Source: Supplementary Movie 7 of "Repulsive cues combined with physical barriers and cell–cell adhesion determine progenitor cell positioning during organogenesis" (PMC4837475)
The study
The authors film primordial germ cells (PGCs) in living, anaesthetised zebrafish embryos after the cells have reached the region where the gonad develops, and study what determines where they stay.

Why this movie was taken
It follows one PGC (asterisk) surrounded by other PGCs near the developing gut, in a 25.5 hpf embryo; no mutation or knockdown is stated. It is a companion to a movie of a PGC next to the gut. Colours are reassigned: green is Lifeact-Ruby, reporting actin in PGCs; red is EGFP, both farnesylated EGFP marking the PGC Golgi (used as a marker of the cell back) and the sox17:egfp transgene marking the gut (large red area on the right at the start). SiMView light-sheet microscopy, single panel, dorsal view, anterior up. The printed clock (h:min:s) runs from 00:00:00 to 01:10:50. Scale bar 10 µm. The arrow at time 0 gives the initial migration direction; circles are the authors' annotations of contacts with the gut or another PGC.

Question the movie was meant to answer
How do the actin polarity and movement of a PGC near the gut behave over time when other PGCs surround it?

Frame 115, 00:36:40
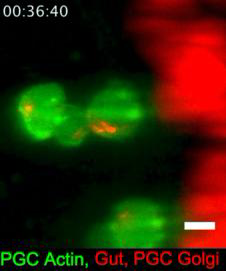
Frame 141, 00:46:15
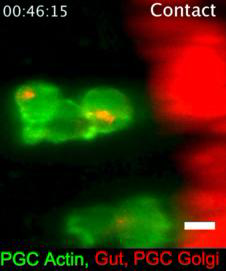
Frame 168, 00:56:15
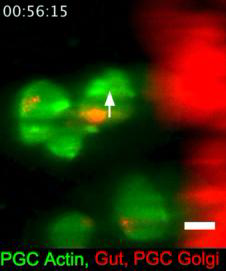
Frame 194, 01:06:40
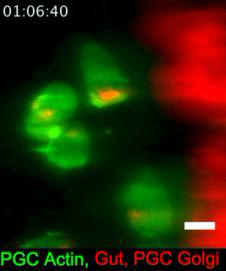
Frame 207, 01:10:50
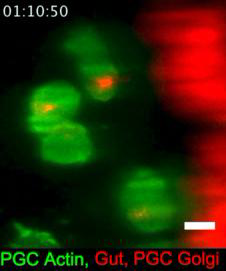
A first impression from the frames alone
A small Lifeact-positive speck seems to stay behind at the old contact site when the marked PGC leaves. Seen: the marked PGC's intense posterior corner focus (49:10-51:40) shrinks to a small spot by 53:45-56:15. From 59:35 to 01:06:40 a faint spot persists in the dark gap at nearly the same place while the cell body and Golgi move anteriorly. It barely follows the cell and dims. The notes treat the focus as simply dispersing. Inference: the cell may have shed a membrane-bounded fragment, a retraction-fibre remnant or a migrasome-like body at a contact it held for many minutes. That would point to adhesion there and leave material that other cells could sense or clear. Alternatives are a fine tether out of plane, the tip of a wedged-PGC process, or debris. Lifeact was stated to report actin in PGCs, so a PGC origin is plausible.

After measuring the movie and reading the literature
Bright actin speck left where germ cells parted
In one of three partings between zebrafish germ cells in this movie, the bright actin spot at the shared corner split and a faint fleck about 2 micrometres across stayed in the gap for over ten minutes; which cell it came from, and whether it was cut loose, cannot be told.

The raw stack and two-colour membrane labels are not available, so whether the speck is cut loose, and which cell made it, is untested. What follows concerns one event, at one of three PGC-PGC separations in one embryo.

Near the gut the marked PGC is pressed against a dimmer, wedged PGC. A bright actin focus appears in the cleft between their posterior corners at frames 138-140, at the end of the wedged cell's own actin band. The first reader gave this focus to the marked cell; the pixels do not decide that.

As the marked PGC forms an anterior front and leaves, the focus shrinks and then splits: one spot at frame 175, two about 3 µm apart at 176. The lower one stays in the gap. It is detected in 23 of 28 distinct frames from 177 to the end, against 47 of 842 for other dark windows of about the same size. The observation therefore holds, with corrections: the speck drifts about 6 µm to the right, lasts to the last frame, and flickers, re-brightening near frame 193.

No strand to the marked cell is measurable after frame 175. Toward the wedged PGC a weak bridge persists: above the control-row mean in all 18 frames tested, above the control maximum in 6. It fades later as the gap reaches 9-11 µm. A broken contact focus leaving a PGC-derived remnant is the best reading (about 50%); a fibre tip still joined to the wedged PGC is a serious rival (about 32%); debris remains possible (about 14%), since free specks exist elsewhere in this embryo. A membrane-bounded fragment, a migrasome, or a cue for other cells has no support here.

The counts do not favour a general behaviour. When the marked PGC left the lower PGC, its tail was drawn back without a lasting speck, and the lower pair left only scattered detections. The three other movies opened cannot test it.

The source paper does not mention the speck in the passages read or in Fig. 6. The behaviour has a close precedent: in Drosophila, separating PGCs form F-actin foci that are the last tether and are then either pulled into tails or snapped off and left behind (PMC7479147). Both outcomes resemble what is seen here: one tail drawn back, one speck left. What remains as new is a possible zebrafish example, seen once.

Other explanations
1. Tip of a retraction fibre or process still joined to the wedged PGC, about 32%. For: the parent focus lay at the end of that cell's actin band; the glare-corrected bridge is 13-20 at frames 176-178 and 5-12 at 180-190, always above the mean of speck-free control rows (-5 to +3), and above their maximum at frames 186, 187, 190, 192, 194 and, narrowly, 176. Against: in the other 12 of 18 frames it is below the control maximum; it falls to 0-3 by frames 196-207; the speck moves away from that cell.
2. Unrelated debris revealed as glare moves off, about 14%. For: free specks exist elsewhere, one through frames 27-98. Against: chance occupancy of a similar window is about 6% (47 of 842) versus 23 of 28 here, and the speck traces to a brighter contact focus; but one persistent debris particle would also give a high count, so this test excludes noise better than debris.
3. Thin tether to the marked PGC, about 3%: no upward bridge.
4. Noise, compression or annotation, about 1%.

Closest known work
Nearest, opened: PMC7479147, Drosophila PGC cluster dispersal. Rear cortices contract into F-actin foci that become the primary tether between PGCs, then are 'tugged off ... and incorporated into trailing tails' or 'snapped off and left behind in the endoderm cavity'. Same: Lifeact focus at a PGC-PGC contact, separation, speck left. Left as new: only the species and the late gonad-region setting, in one event.
PMC10698254 (opened): migrasome review; 0.5-3 µm vesicles on retraction fibres, present in zebrafish gastrulae. Size overlaps, but no marker or fibre here, and no germ cell case in the passages read.
PMC8260996 (opened by keyword): zebrafish PGC migration review; hits only in its reference list.
Not opened, search openings only: PMC7588466 (E-cadherin and PGC blebs); PMC9536838 (C. elegans PGC lobes cannibalized).

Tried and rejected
Noise: rejected. Same detector at other separations: the marked/lower box gave hits in 26 of 43 frames, but frame by frame these are the marked cell's own textured rear (frames 49-61) and scattered points by the neighbouring cell; none forms a lasting speck in the gap. Lower pair: 5 of 20 frames, scattered positions. The earlier wedged/marked gap had only 17% usable area, so its 1 of 16 is uninformative. Bridge test: none to the marked cell, weak to the wedged cell. Gut registration: 4-13 px apparent shift after frame 190, possibly texture change, so tracks were not corrected. Migrasome: no evidence. Complete dispersal of the focus: rejected, since a speck remains.

